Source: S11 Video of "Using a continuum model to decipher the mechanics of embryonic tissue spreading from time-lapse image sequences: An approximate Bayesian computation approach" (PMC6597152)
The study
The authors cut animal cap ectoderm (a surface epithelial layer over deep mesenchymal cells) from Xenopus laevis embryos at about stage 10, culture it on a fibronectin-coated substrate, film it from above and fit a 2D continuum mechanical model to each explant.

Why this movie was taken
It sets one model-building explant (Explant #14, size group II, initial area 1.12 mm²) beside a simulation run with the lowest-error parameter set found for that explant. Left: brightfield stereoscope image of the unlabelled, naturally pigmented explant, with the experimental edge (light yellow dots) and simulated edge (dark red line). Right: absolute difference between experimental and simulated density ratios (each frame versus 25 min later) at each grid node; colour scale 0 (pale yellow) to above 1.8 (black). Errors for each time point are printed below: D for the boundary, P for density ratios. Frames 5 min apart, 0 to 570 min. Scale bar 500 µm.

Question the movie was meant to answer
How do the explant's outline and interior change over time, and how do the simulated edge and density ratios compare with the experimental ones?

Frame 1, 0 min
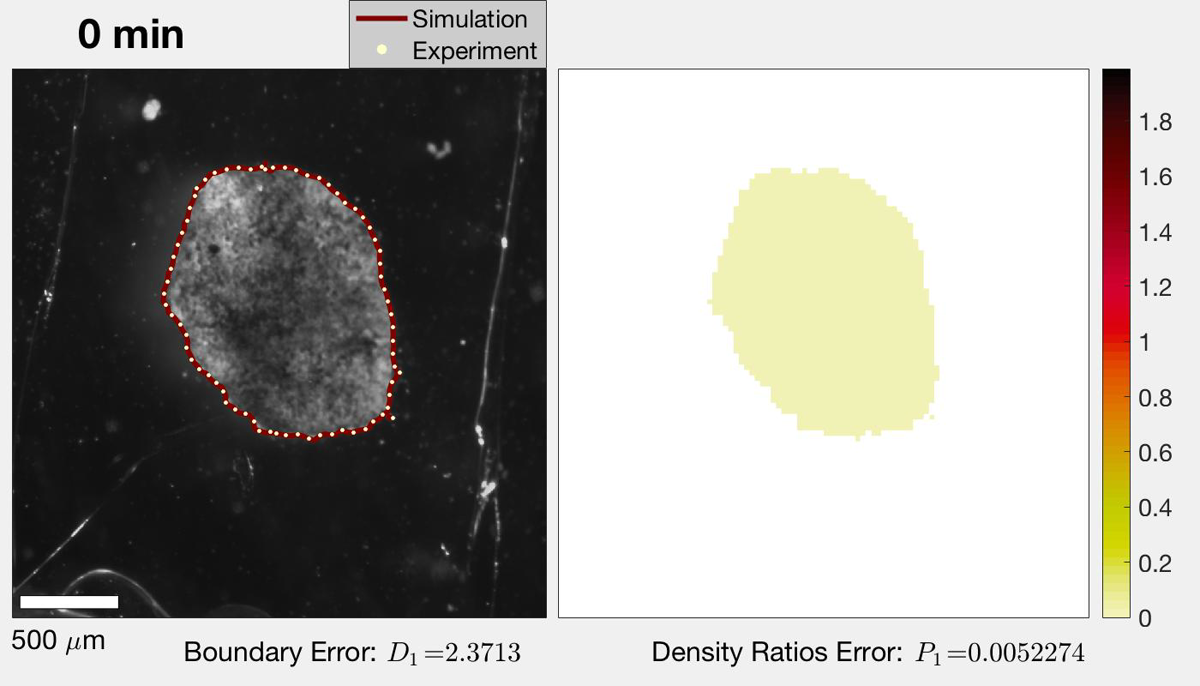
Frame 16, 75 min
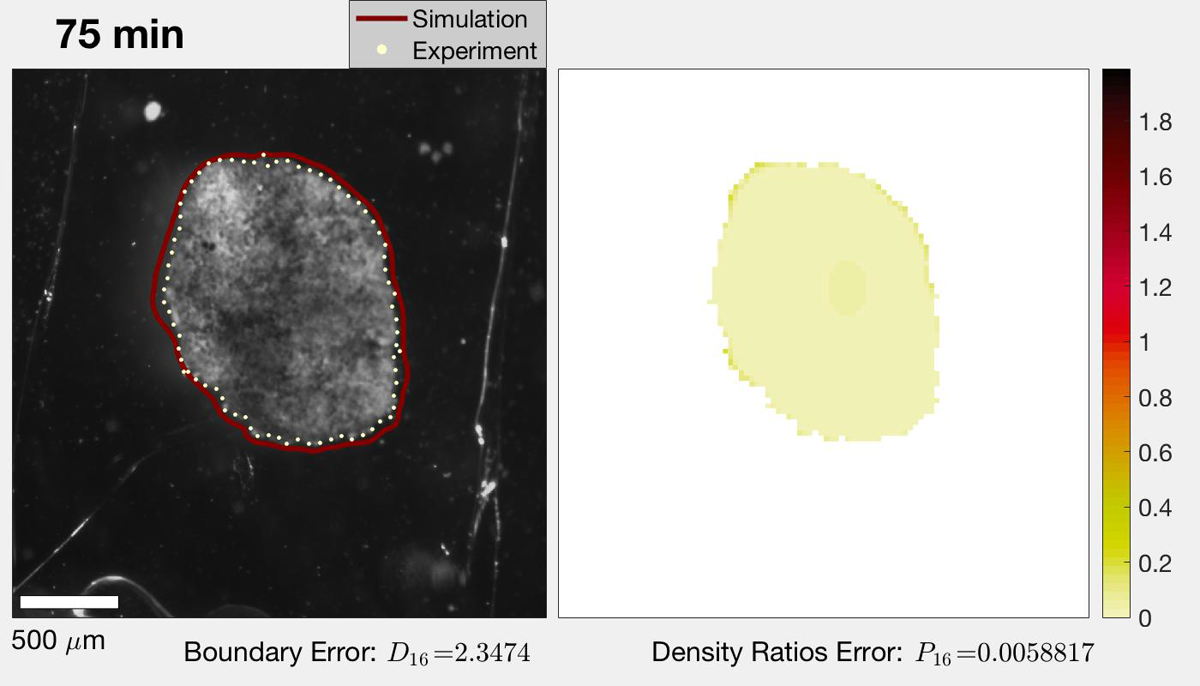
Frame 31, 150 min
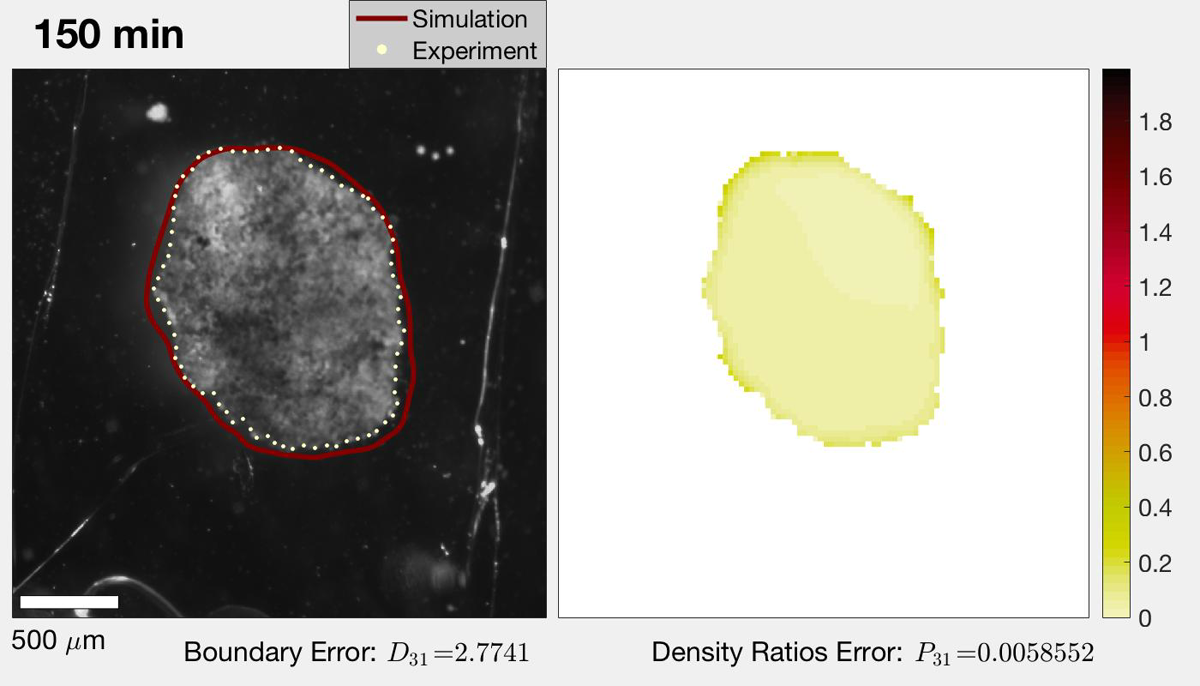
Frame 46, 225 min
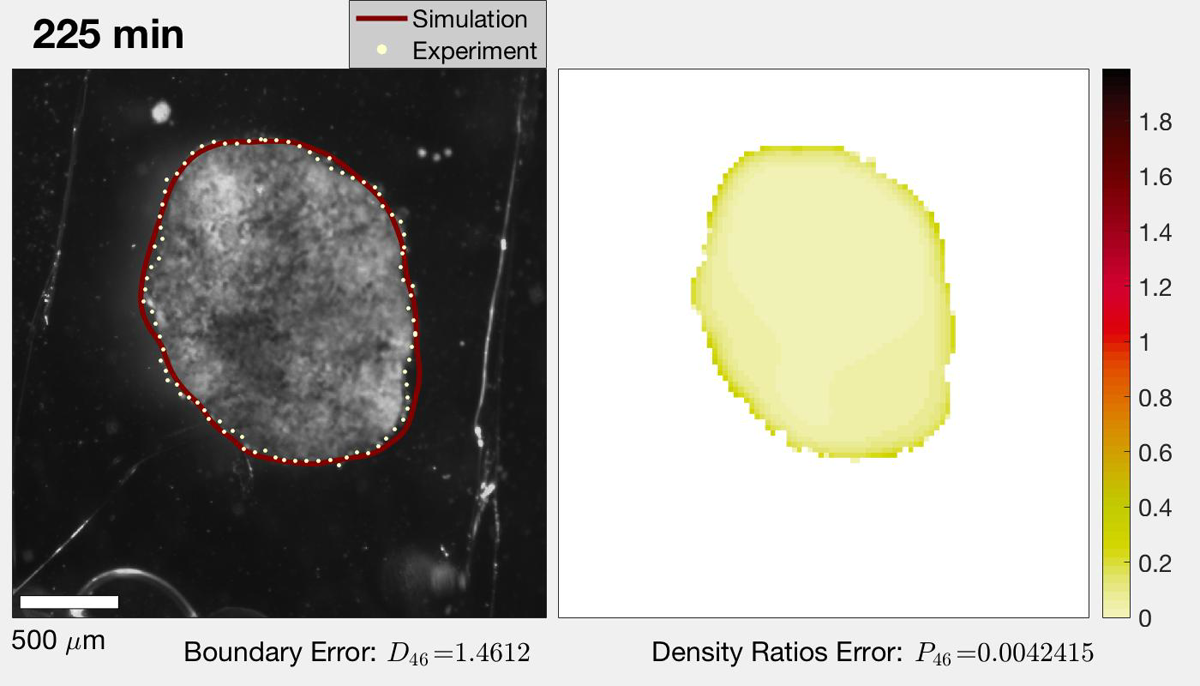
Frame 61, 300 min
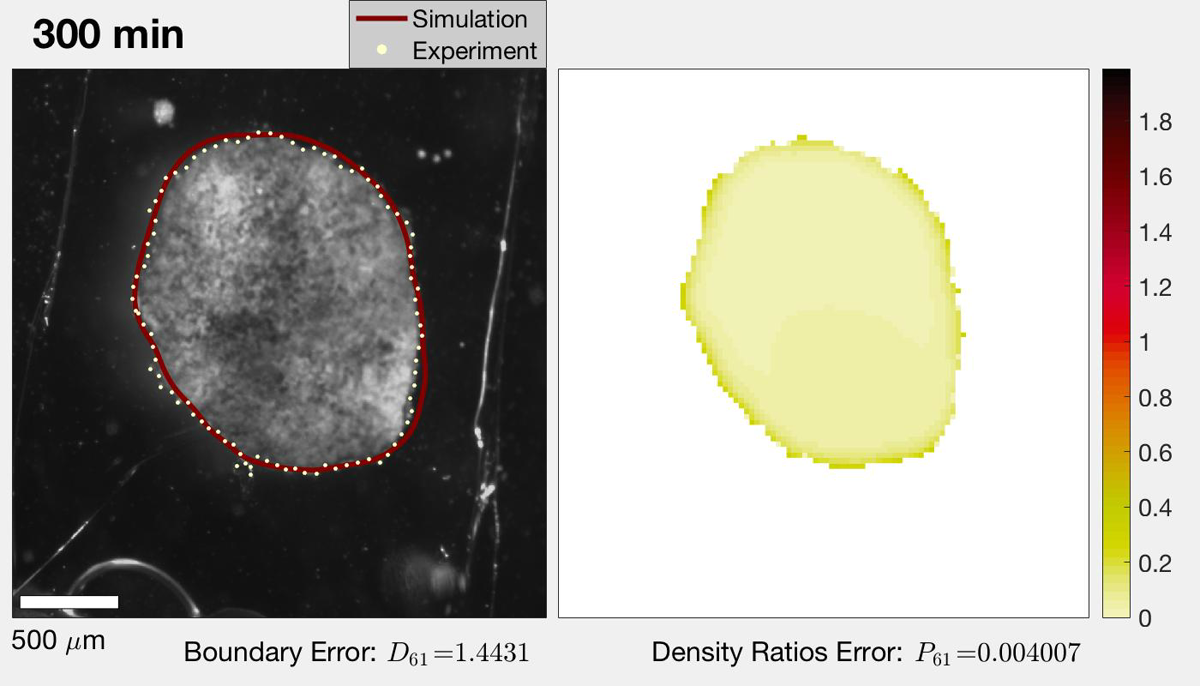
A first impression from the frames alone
The margin stalls while the interior keeps stretching, then the edge surges. The margin hardly moves from about 25 to 110 min, then advances at about 50-60 µm per hour. During the stall the pigmented surface still spreads: over 0-75 min it gains about 15% against about 10% for the footprint, and at 75-150 min the centre gains about 14% against 5% nearer the margin. Interior expansion therefore precedes renewed edge advance, the reverse of what edge traction alone predicts. Radial intercalation or cell flattening inside the sheet might lower its resistance before the edge can move. A domed cap flattening or a rim tucking under could give the same view from above.

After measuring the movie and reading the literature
Tissue centre keeps stretching while its edge stalls
In two of five frog skin explants the edge almost stopped for over an hour while the pigmented surface in the middle went on expanding and the rim became narrower as seen from above; why this happens was not tested.

No side view, thickness or force was recorded, so only the motion, not its cause, can be settled. The motion was found in 2 of 5 explants.

Ectoderm on fibronectin is expected to spread because marginal cells pull outward. If that were all, the middle should stretch only as the margin moves. In Explant #14 the margin advances for half an hour, almost stops until about 110 min (minimum about 4 µm/h), then surges to 58 µm/h near 160 min. A pixel threshold that ignores the authors' outline shows the plateau too, and kymographs show the rim stalling on three of four lines.

I tracked the pigment texture independently; a synthetic 7% dilation came back as 7.1%. During 30-110 min the footprint grew 2.5% and the centre 16%, while the rim lost 5-8% of its projected area, all of it radially. Six tracker settings agree. Background drift was at most half a pixel to 150 min. Explant C, of similar size and on the same dark background, matches: footprint +1.5%, centre +14-15%, rim -3 to -6%. Explants #1, #8 and #17 do not. #14 and C may share a session, so they may not be independent.

Several measurements limit the story. In #14 the rim leads at 150-220 min (15% against 5%), but in C rim and centre are equal during its surge, and the rim leads only later. In #14 the centre slows after the peak of the surge, not before it. Late in the films the centre again outruns the rim although the edge is advancing, so this gradient is not peculiar to the stall; the near-fixed footprint is.

Continuing apical expansion against a held margin fits best. Rounding up of a cut cap, or a radially contracting rim that pulls on the centre, would look much the same from above. Simple flattening of a dome is unlikely, since it should stretch the flanks most (inference). That interior expansion lowers resistance and sets off the surge is not supported: the central rate does not rise beforehand.

The source paper plots the plateau in Fig 1C without comment, fits straight lines, and allows that thinning may be active and parameters may change in time. It does not describe the centre-rim mismatch. Fig 4, which shows Explant C, could not be opened within the call limit. Tissue-autonomous intercalation is known to be needed for ectoderm spreading (PMC4865533). What remains new, within eight open-access searches, is the mismatch itself. Side views through the stall would decide.

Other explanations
1. Rounding up or bending of a freshly cut cap, rim curling under and outer face stretched. About 25%. For: radial-only rim shortening, soon after plating. Against: central expansion returns at 360-540 min with the edge advancing. May coexist with the best explanation. Needs a side view; untested.
2. A contracting rim pulls on the centre. About 20%. For: rim area falls while the centre stretches. Against: rim grows tangentially (1.04 and 1.03), so no purse string; radial contraction stays possible. Needs force or cell outlines; untested.
3. A dome simply flattening. About 5%. Geometry (inference) predicts most projected gain on steep flanks; the opposite is seen. An initially dimpled centre is not excluded.
4. Outline, drift or zoom artefact. About 5%. Against: strain contrast independent of the outline, stable background, control passed, not produced by the same measurement in three other explants. The change in ring-to-edge distance (about 3 px) is below the authors' 5 px outline error and is not relied on.
A shared session event (temperature, medium) could set the timing in #14 and C; not testable here.

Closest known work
PMC6597152 (opened, source): same data; plots the plateau and models surface gain as a growth term; does not describe the centre-rim mismatch.
PMC4865533 (nearest outside paper, passages opened): Szabó 2016. Same: radial intercalation is tissue autonomous and needed for spreading of Xenopus ectoderm; autonomous expansion of the superficial layer is left open. Differs: no stalled margin and no edge-versus-interior timing in the passages read.
PMC11285874 (passages opened): aggregates held at an adhesive boundary turn flow upward and inward. Same: outward motion at a held edge is diverted. Differs: bulk strain there is negative, here the visible centre expands.
PMC4893800 (abstract only): skin epiboly by autonomous radial rearrangement in mammals.
PMC12516192 (abstract only): wound lysate triggers transient contraction of Xenopus epithelium; a possible cause of a stall, untested.
Left as new: only the kinematics, a centre that grows about 15% over a nearly fixed footprint with a radially narrowing rim, in 2 explants.

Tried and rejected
Drift, zoom change or duplicate frames as the cause. Outline error alone: pixel edge and internal strain agree. Tracker bias: control and six settings. Purse-string rim: tangential strain is positive. A general feature of all explants: absent in 3 of 5. Interior speeding up before the surge: not seen. Centre ahead of rim as a mark of the stall alone: rejected, it recurs late with an advancing edge. A clean reversal at the surge in both explants: rejected, clear in #14, late and weaker in C. Thresholds 60 and 70 failed to segment frame 1.

